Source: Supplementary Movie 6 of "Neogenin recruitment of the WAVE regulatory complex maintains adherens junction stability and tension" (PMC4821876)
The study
The authors use siRNA knockdown and live imaging in Caco-2 cells, a human colonic epithelial line grown as monolayers, to ask what the axon guidance receptor Neogenin does at adherens junctions, the cadherin-based contacts between neighbouring cells.

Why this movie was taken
It follows the actin cytoskeleton at cell-cell contacts in live cells cotransfected with Neogenin siRNA and LifeAct-GFP, which labels F-actin (green). A companion movie shows control siRNA cells. There is one image panel between black side bars; two neighbouring cells are labelled Cell 1 and Cell 2, and a white arrow marks a site of interest. A clock is printed, starting at 0 s. The caption gives 2 frame/s over 200 s, which does not match the 301 frames in the file, so use the printed clock. The last frame is a blank white panel, not data. No scale is given.

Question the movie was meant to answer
How does F-actin at and near the contact between the cells behave over time when Neogenin is knocked down?

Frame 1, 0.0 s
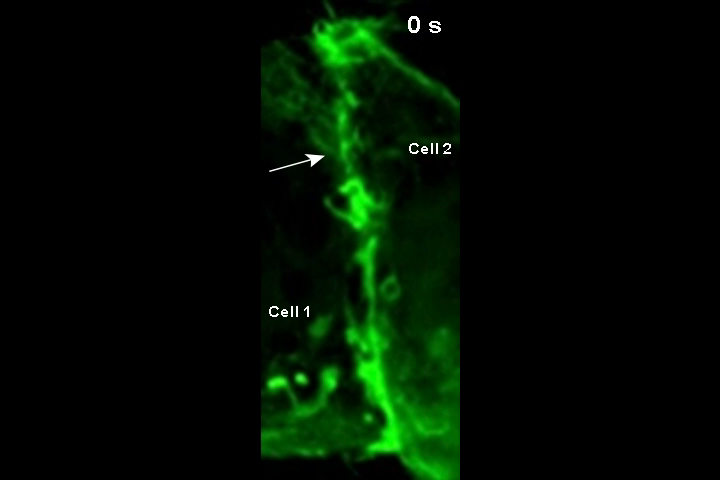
Two neighbouring Caco-2 cells are holding on to each other through an adherens junction, where E-cadherin from each cell binds its partner across the gap and is coupled by catenins to cortical actin inside. In other epithelia, Arp2/3-nucleated branched actin and myosin-bearing bundles support this belt; their constant turnover and contraction keep cadherin clustered and the contact under tension. Here Neogenin has been targeted by siRNA, and the movie asks whether junctional actin can still hold a steady, continuous organisation without normal levels of the receptor. LifeAct-GFP reports F-actin, but not cadherin, tension or which cell owns a given filament at the shared border.

At the start, the cells still have a recognisable actin-lined contact, but its F-actin is uneven. It is thin and beaded beside the arrow, gathers into a looped knot just beyond, drops at a short gap, then continues as a thicker band into a cell corner. Faint F-actin meshwork extends into Cell 1 near the arrow, possibly a protrusion or loosely attached cortex. Cell 1 also holds bright puncta and a hooked structure, and Cell 2 a small ring, perhaps actin-coated vesicles. One frame cannot show whether this patchiness is instability, nor, without the control, whether knockdown caused it.

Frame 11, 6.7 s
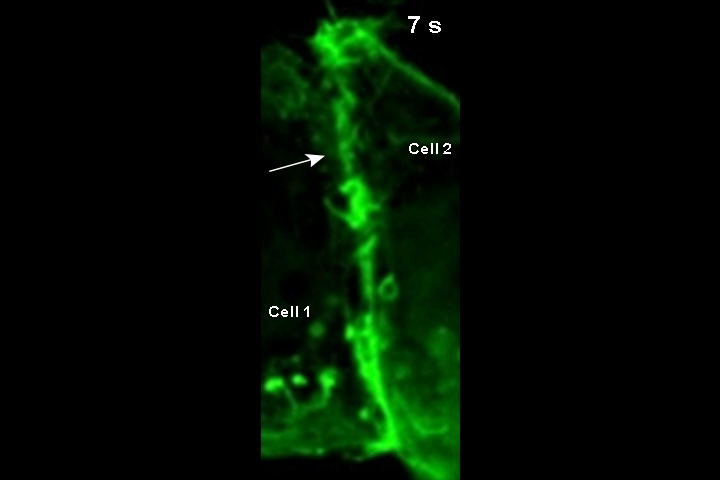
The junctional actin is being remodelled locally within seconds while the contact as a whole holds. The clock steps straight from 0 to 7 s, so this is a single before-and-after comparison and the order of events is hidden. Near the arrow, the faint meshwork in Cell 1 has largely faded, and F-actin along the border there is broader and less beaded, with fuzzy edges. Cell 1's network may have disassembled, as cofilin-driven turnover of branched actin can do this quickly, or it may have been drawn into the border; a small focus shift could also hide a thin sheet.

The thicker stretch toward the lower corner has also rearranged from lumps into a more open, mesh-like band. The looped knot and the gap beyond it persist, so some of the junction's patchiness outlasts this turnover. Cell 1's hooked structure has thinned, while Cell 2's ring remains beside the junction. Rapid turnover is normal at cadherin contacts, so this does not yet reveal a knockdown effect.

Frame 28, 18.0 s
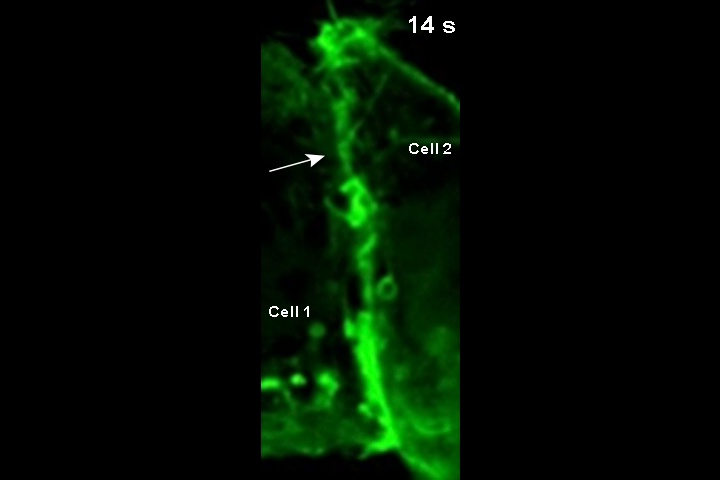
The junctional actin is being reorganised in different ways along the same contact. Toward the lower corner, the open mesh has closed into a denser, more continuous band by the 14 s clock step. Filaments there may be bundling, perhaps drawn together by myosin II and crosslinkers, or new polymer may have filled the gaps; LifeAct cannot separate these.

Nearer the arrow, the border actin has become thinner, and fine spikes reach from it into the Cell 2 side, where a straight filament also stands out more clearly. These could be small protrusions or filaments splaying from the cortex. The knot has opened slightly. The strand beyond it has kinked into oblique, unevenly filled segments, but they stay joined, and the weak spot between knot and strand has not deepened, so the belt here is uneven rather than broken. Cell 1's hook has partly collapsed, while Cell 2's ring persists. Whether this uneven remodelling exceeds normal turnover still needs the control.

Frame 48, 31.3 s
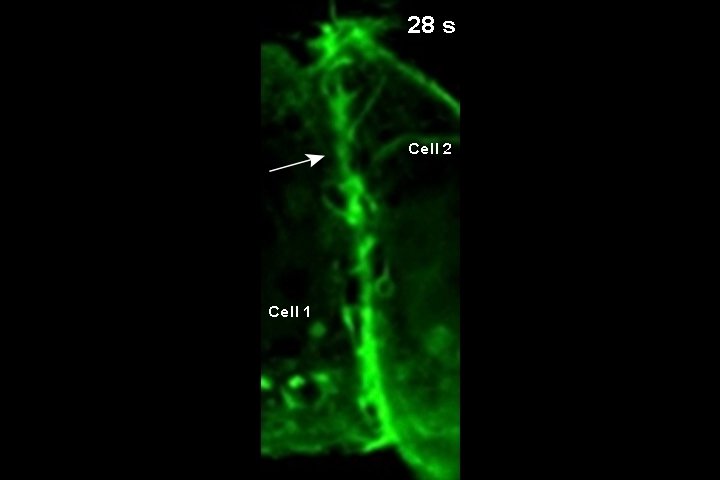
The junction's two densest F-actin stores are loosening together, so the compaction seen at 14 s was short-lived. On the lower band's Cell 1 side, a short strand begins to separate by the 21 s clock step. By 28 s it stands off as a narrow wedge and a small hole has opened near the corner. Filament bundles may be peeling from the cortex as crosslinks or cadherin–catenin attachments release, or membrane may be folding or budding there. The rest of the band remains continuous, so the contact is not visibly coming apart. Beyond the arrow, the knot's dense core shrinks by more than half in area between 14 and 28 s, probably as its filaments disassemble or unbundle, while the strand beyond it stays beaded but joined.

Between 21 and 28 s a curved filament extends through Cell 2 toward the border, by growth or movement into focus. Cell 2's ring now carries a short tail, perhaps a tether or propulsive actin. Cell 1's fading hook now partly outlines a dark round body, possibly a vacuole.

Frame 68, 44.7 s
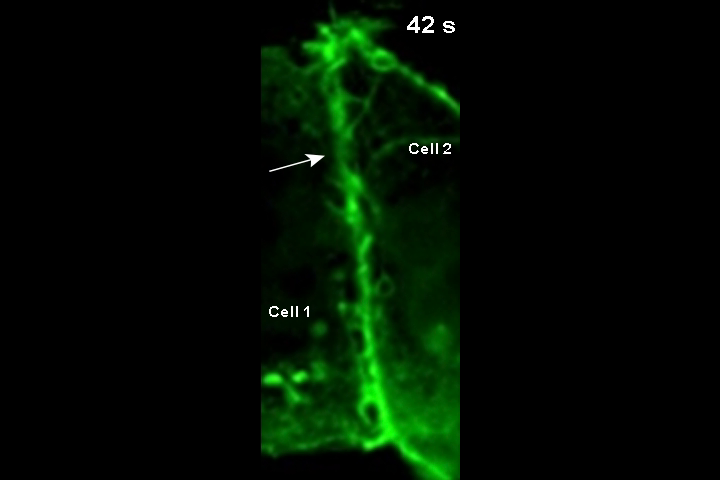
The junction is losing F-actin both from its densest stretch and from the knot, so the loosening seen at 28 s has gone further. The strand peeling off on the Cell 1 side bends away from the band by 35 s and is mostly reduced to small puncta by 42 s, while the band beside it narrows. Probably the detached bundle was severed and depolymerised once it lost its cortical anchorage, although drifting out of focus could look similar. The hole near the corner has meanwhile become a clear actin-rimmed ring, perhaps a membrane pocket or vesicle.

Next to the arrow, junctional actin has dimmed by about a quarter. The knot opens into splayed filaments and its brightest core shrinks again by more than half, though a faint loop still encloses a dark pocket on its Cell 1 side. A thin strand still runs on beyond the knot, so the contact holds with less actin.

Actin is also assembling or moving into view elsewhere: by 42 s a new ring sits on Cell 2's outer edge near the upper corner, and the straight filament below it now looks forked. Cell 2's older ring has faded and its tail has shortened to a stub.

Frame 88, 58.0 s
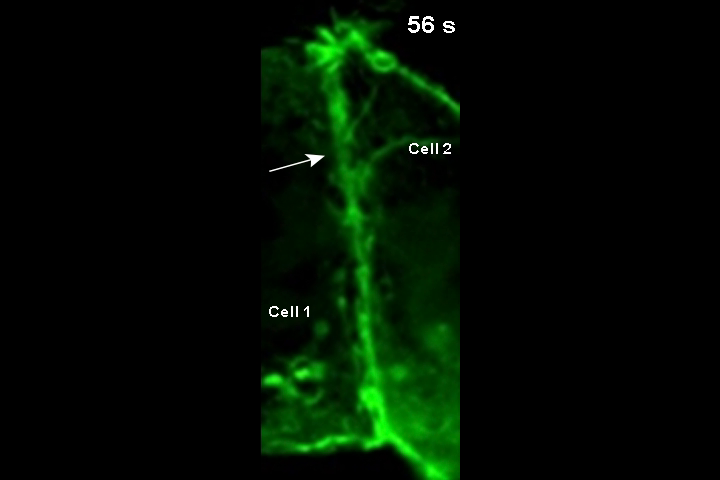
The junction is gathering F-actin into a compact clump near the lower corner while the knot beyond the arrow keeps coming apart, so gain and loss run side by side. At 49 s, actin thickens just above the actin-rimmed ring as the ring narrows; by 56 s the ring has closed down, leaving the clump and a ragged Cell 1 edge. Actomyosin may have squeezed a membrane pocket shut, or new branched actin may have assembled around it. Above the clump, the border has become a thinner, straighter strand, suggesting bundling or raised tension, which LifeAct cannot measure.

The knot's signal drops by a further fifth between 42 and 56 s, and its remains spread as looser actin on the Cell 2 side, where Cell 2's curved filament now appears to meet it. That could let cortical cables pull on the contact, but overlap in projection is possible.

Cell 1's lower edge has gained a thicker bundle; the dark area beyond it may be open or an unlabelled neighbour. Actin arcs now outline Cell 1's round, dark bodies more clearly. Cell 2's older ring has lost most of its rim, but a dark centre remains in the same place, so its actin coat may be going while the compartment stays.

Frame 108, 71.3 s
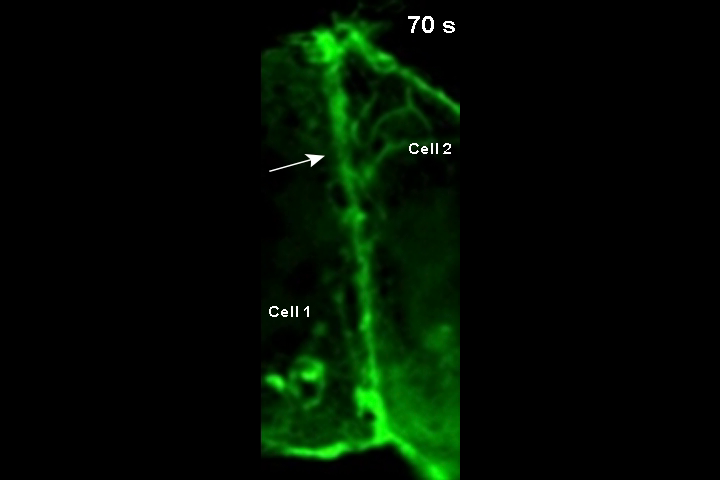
The knot beyond the arrow is almost dissolved: by 70 s its site holds less than half its starting F-actin signal, and the border there is a thin strand. On the strand's Cell 1 side, faint actin still outlines the dark pocket that the knot's loop enclosed, so the pocket has outlasted most of the actin around it. It may be a fold or bulge of membrane at the contact.

The clump near the lower corner is opening again, so the closure at 56 s was not a lasting repair. By 63 s a finger of F-actin extends from it on the Cell 1 side, and by 70 s this curls around a dark pocket, perhaps cortex folding around membrane or a bundle peeling away. The strand above stays thin but continuous, so the contact holds.

In Cell 2, a faint arc at 63 s becomes a web of curved, joined filaments by 70 s, linking toward the outer edge. These visible forks are probably meeting bundles, since individual Arp2/3 branches are too small to resolve; cortex moving into focus is also possible. The older curved filament is now kinked.

Actin surrounds Cell 1's round body more completely, perhaps coating a vacuole, while Cell 2's outer-edge ring flattens.

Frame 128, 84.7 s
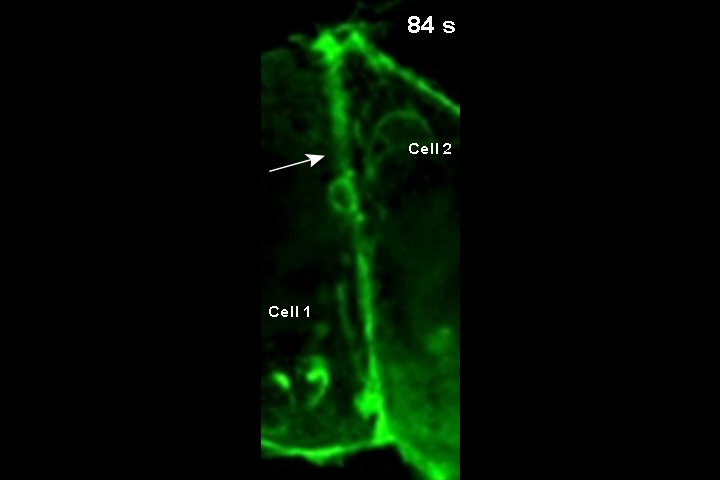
F-actin is assembling around the dark pocket on the Cell 1 side of the border, just beyond the arrow. Only faint actin outlined this pocket at 70 and 77 s; by 84 s a distinct closed ring sits in the same place, and signal at the site rises by nearly half. New actin has therefore probably coated an existing membrane pocket or bulge, which fits a companion membrane-GFP movie of knockdown cells where round bulges sit on the contact for tens of seconds. Cadherin uptake is possible, but LifeAct does not show membrane or cadherin. The border strand still passes beside the ring, so the belt is not broken there, but next to the arrow its dimmest point falls by about a fifth from 70 to 84 s.

Farther along, a thin strand sharpens parallel to the junction inside Cell 1, perhaps a partly detached bundle. The lower clump fills in by 77 s and stays compact. A short pointed protrusion appears on Cell 1's lower edge.

Cell 2's web loses its fork and kinked filament by 84 s, leaving mainly an arc. Actin around Cell 1's round body shrinks to a hook, so that apparent coat was also transient.

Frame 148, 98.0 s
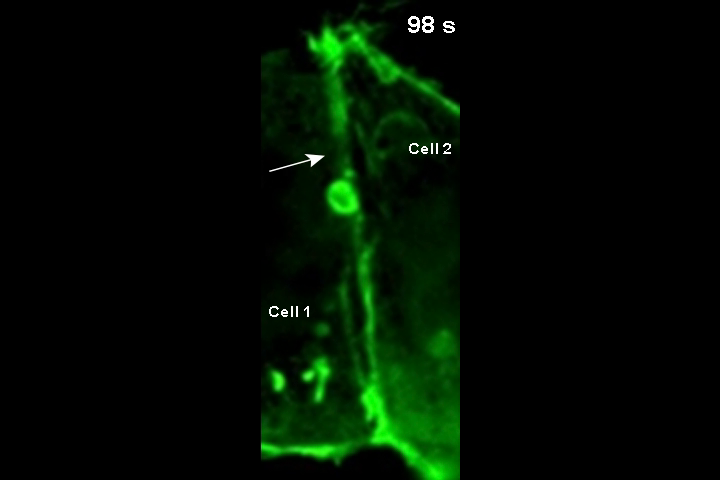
Actin is building up strongly on the ring just beyond the arrow while the belt next to the arrow fades away, so F-actin is becoming concentrated in one spot instead of spread along the contact. The ring's wall brightens sharply by 91 s, and by 98 s it is thicker and the centre has partly filled, with signal at the site nearly doubled since 84 s and little change in size or position. That favours new polymerisation on a membrane pocket or bulge over a simple loop of old cortex, probably driven by Arp2/3. A shell shifting in focus could also fill the centre. The ring is not visibly moving away, so internalisation is not shown.

By 98 s the thinnest stretch of border next to the arrow is no brighter than Cell 2's cytoplasm, so the actin belt is interrupted there. It may be disassembling or losing actin subunits to the ring; adhesion may persist without it. Farther along, the strand becomes wavier, with a clearer gap between it and the parallel bundle in Cell 1, and the lower clump reopens raggedly. Another actin loop widens along Cell 2's outer edge, so remodelling is not confined to the shared contact.

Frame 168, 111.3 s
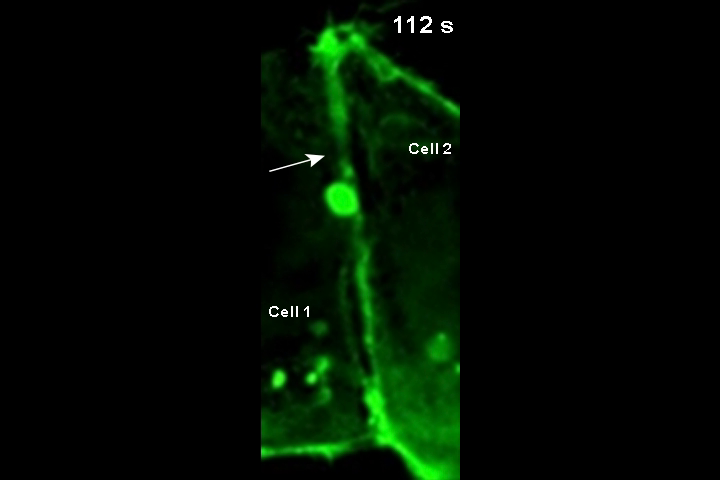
The ring just beyond the arrow has become a filled F-actin body, while the belt next to the arrow remains interrupted. The body's centre is almost closed by 105 s and uniformly bright by 112 s, with little change in size or position. That fits polymerisation inward from an actin coat, or collapse of a small pocket within it, though defocus or detector saturation could hide a remaining hollow. It still touches the border, so there is no sign of release into Cell 1. At both steps the weakest stretch of border by the arrow barely exceeds the cytoplasm beside it, so this gap in the belt is not a single-image flicker; cadherin could still join the membranes across it.

Farther along, the junctional strand is wavy and spiky at 105 s, then straighter and beaded by 112 s, while the parallel Cell 1 bundle fades but stays separate. The lower clump has narrowed into a denser mass with a ragged edge.

Cell 1's hook breaks into puncta and a faint curl, and Cell 2's arc and filaments dim. Actin may be disassembling there, but these changes do not show that it feeds the bright body.

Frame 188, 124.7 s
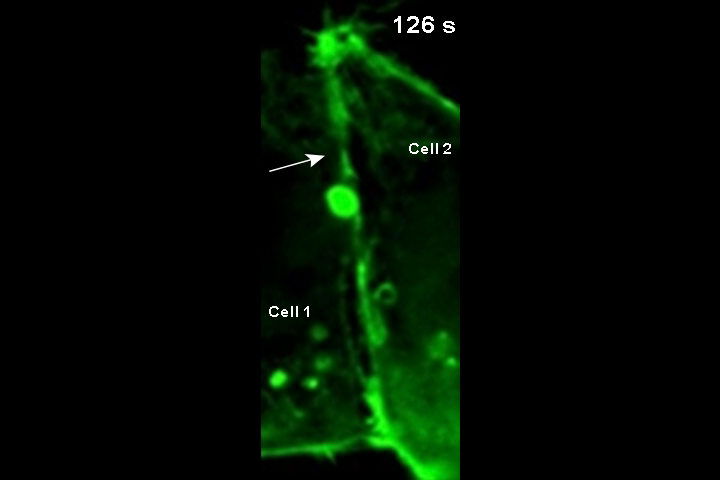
The break in the actin belt beside the arrow is starting to refill, while the contact throws off actin-lined structures on its Cell 2 side too. At 119 s the weakest stretch by the arrow is still at cytoplasmic level; by 126 s a spike of F-actin has grown from the bright body toward the upper border, narrowing the gap. The body's own signal has levelled off, unless saturation hides further gain.

At 119 s an elongated loop of F-actin bulges from the middle of the strand into Cell 2, with a faint ring beside it, clearer by 126 s though incomplete. This ring lies, within a fraction of its width, where Cell 2's first ring faded, and a faint dark spot lay there in between. Actin has therefore probably re-coated the same persistent pocket, rather than a vesicle newly budding from the loop; return to focus remains possible.

Cell 1's parallel bundle fades to faint beads, while the space between it and the border begins to darken. The lower clump stretches into a ragged band. Cell 1's curl and Cell 2's arc have mostly gone, probably through disassembly.

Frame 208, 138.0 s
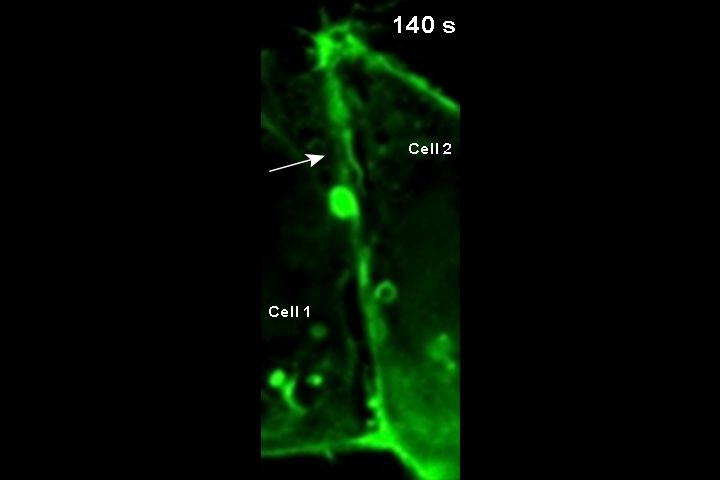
The junction is regaining F-actin beside the arrow, but as a strand that does not stay in line with the belt. By the 133 s clock step, the spike there joins the upper border and the bright body, closing the break. By 140 s, a wavy filament bundle instead passes the body on the Cell 2 side, leaving only faint actin directly above it. The bundle may have grown and then buckled or peeled from the cortex under low tension, though LifeAct cannot measure tension. The bright body is slightly smaller but stays filled and attached.

Farther along, a space is opening between the border and Cell 1's parallel bundle, which bows away. By 140 s its darkest parts carry almost no signal, less than Cell 1's cytoplasm, so even unbound probe is excluded. It is therefore probably not cytoplasm behind a peeled bundle but a space between the two cells' cortices, or a vacuole. Fine F-actin strands still cross it, and the lower ragged band breaks into puncta.

Cell 2's ring closes without moving, while the loop beside it shrinks to a faint oval. Inside Cell 1, an actin arc thickens by 140 s around a dark body, probably reassembling on the same vacuole-like surface unless it returned to focus.

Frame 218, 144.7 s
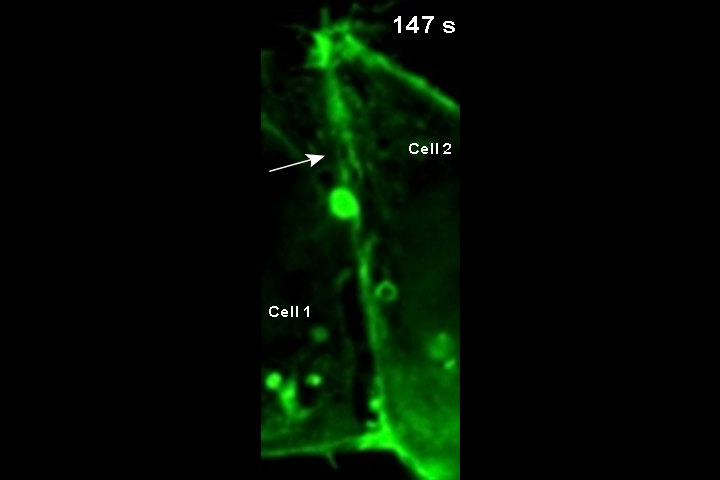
The space between the border and Cell 1's parallel bundle is widening fast: its signal-free area nearly doubles within one clock step, to 147 s, and it is now as dark as the area outside the cells. Cell 1's actin-lined edge is probably drawing away from the border strand. Membrane-GFP in a companion knockdown movie shows paired membranes parting and closing again within tens of seconds; a swelling vacuole could look alike here, as LifeAct does not mark membrane. The two cells remain joined at either end, so this would be local.

Beside the arrow, the wavy bundle frays into several short, oblique filaments on the Cell 2 side. It dims only slightly, so it has probably lost its bundling more than its actin. The bright body stays filled and against the border.

Beyond the body, the junctional strand stays continuous but forks at its upper end, with a branch leaning into Cell 2. The faint oval has largely merged with this strand, while the nearby ring persists in place, further evidence against budding.

Cell 1's arc thickens into a blunt clump against its dark body, favouring local assembly or bundling. The thin spike on Cell 1's lower edge lengthens, probably a filopodium-like protrusion.

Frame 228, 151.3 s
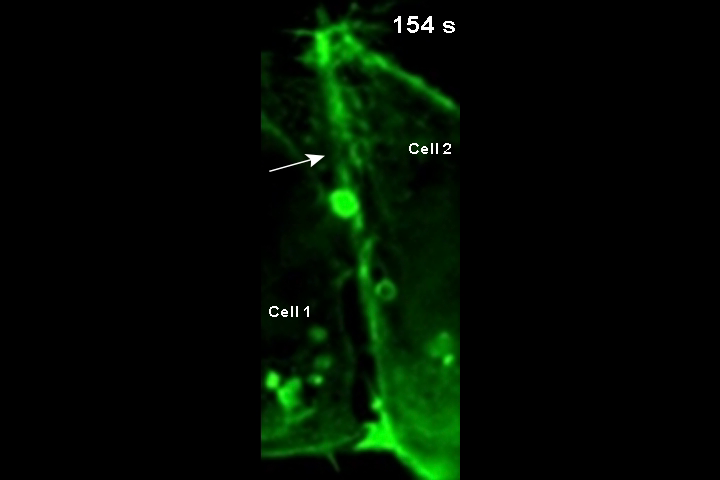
The signal-free space beside Cell 1's parallel bundle keeps growing, by about a third in one clock step, and now runs along much of the lower half of the contact. F-actin on both sides stays thin, with only fine strands dividing the space, so probably little cortex resists the parting. Whether membranes have separated or a compartment inside Cell 1 has swollen cannot be told from actin alone.

Just beyond the bright body, the belt becomes more offset than broken. A short stub brightens next to the body and the forked strand starts again beyond it, but the dim link between them is no weaker than at 147 s and still exceeds the cytoplasm. The body stays in place, so it persists without stabilising the actin beside it.

Next to the arrow, splayed filaments on the Cell 2 side now outline a small loop, probably filaments crossing or coating a new membrane pocket. At the lower corner, one of two puncta merges into the dense actin or disappears.

Cell 1's clump broadens and gains a straight spur, while a faint new punctum appears nearby, either assembling or entering focus.

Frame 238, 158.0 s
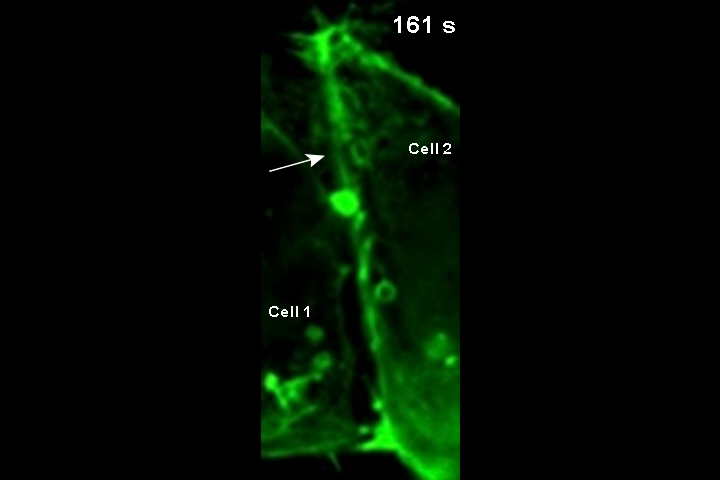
Cell 1's dense actin clump is opening into a bundled network, while the signal-free space beside its parallel bundle nears a limit. Within one clock step, the clump thins into an arm reaching the small punctum beside it and a straight bar below its brightest punctum, with a dark space between. Crosslinkers or myosin probably drew the mesh into bundles, or new filaments grew along a vacuole-like surface. A nearby faint spot becomes more ring-like, either gaining an actin coat or coming into focus.

The signal-free space grows only slightly, and remains as dark as the area outside the cells, so the parting is slowing, perhaps held by the fine strands across it and by the joined ends.

At the junction, a thin strand again joins the upper border to the bright body, and the weak link just beyond the body gains some F-actin. That stretch is therefore turning over rather than parting progressively. The bright body becomes more angular but stays attached, perhaps tugged by neighbouring filaments. Cell 2's small loop beside the arrow and its farther ring persist.

At the lower corner, a punctum now lies apart on the Cell 1 side, probably a remnant of the retracted actin arm.

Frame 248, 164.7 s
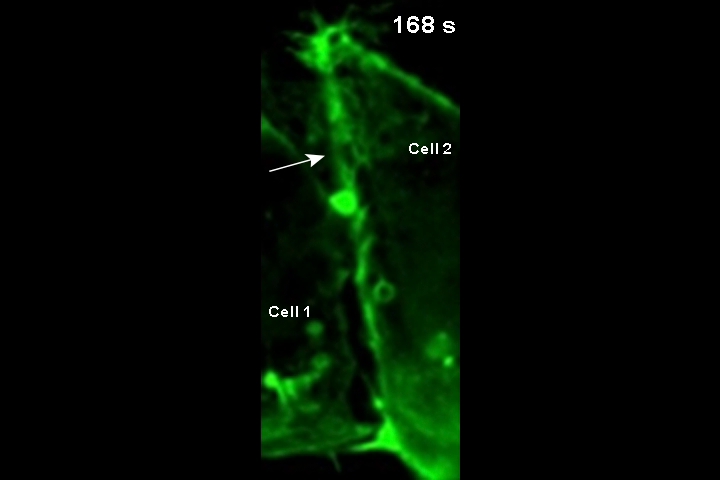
Cell 1's cortex and the junction appear linked across the signal-free space, which has stopped growing and begins to narrow. In this single clock step, a thin F-actin strand, already faint before, reaches from the junctional punctum above the lower corner to the parallel bundle, which kinks to meet it. It could be a newly strengthened filament, a membrane tether or a bundle under pull, though overlap in projection is possible. The space is still nearly as dark as outside the cells, so it has not yet filled with cytoplasm or actin. The isolated corner punctum becomes a dimmer, elongated patch.

Beside the arrow, Cell 2's small loop opens into forked filaments, and the strand joining the bright body broadens and splits. This favours crossing filaments over a closed vesicle coat there. The body stays attached at nearly the same size; the weak link just beyond it brightens slightly, and Cell 2's farther ring persists.

Cell 1's straight bar is reduced to a short segment, probably by severing and depolymerisation or tilt out of focus, while its arm survives as a pronged bundle. The bundled network is therefore also transient.

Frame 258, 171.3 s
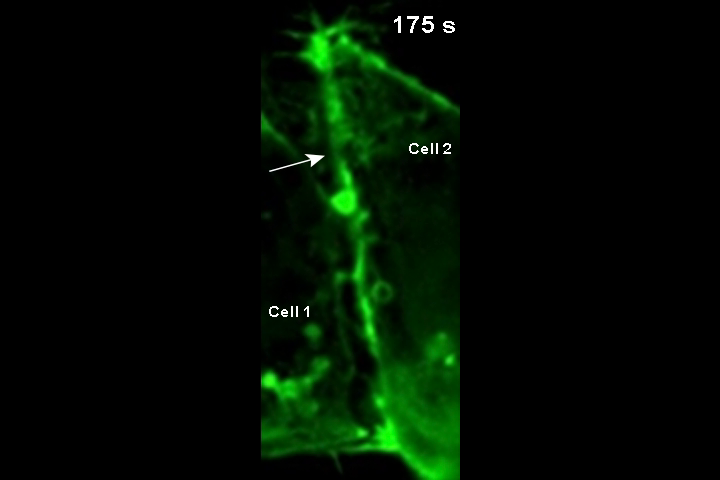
The signal-free space between Cell 1's parallel bundle and the junction collapses: within one clock step about 70% of its area is lost. Its upper part narrows to a slit, while its lower part fills with diffuse signal close to the cytoplasmic level. Cell 1's edge has probably closed back onto the border, or a compartment has emptied, more abruptly than the space opened; cytoplasm rising into the optical section could look similar. A short F-actin arm also crosses at the bundle's upper end to the junctional strand near Cell 2's ring, while the lower strand seen at 168 s fades. Such links may have held the two sides together, though overlap in projection could mimic this. The junctional strand below the arm brightens into a denser, beaded stretch, by polymerisation or bundling.

Beside the arrow, the broad, split connection to the bright body condenses into a single narrow, bright spike, and Cell 2's forked filaments collapse into fuzzy clumps. The body remains attached, and the belt just beyond it, though in oblique pieces, is gaining actin. At the lower corner, a bright punctum reappears on the Cell 1 side.

Cell 1's prongs shorten into lumps, probably by disassembly.

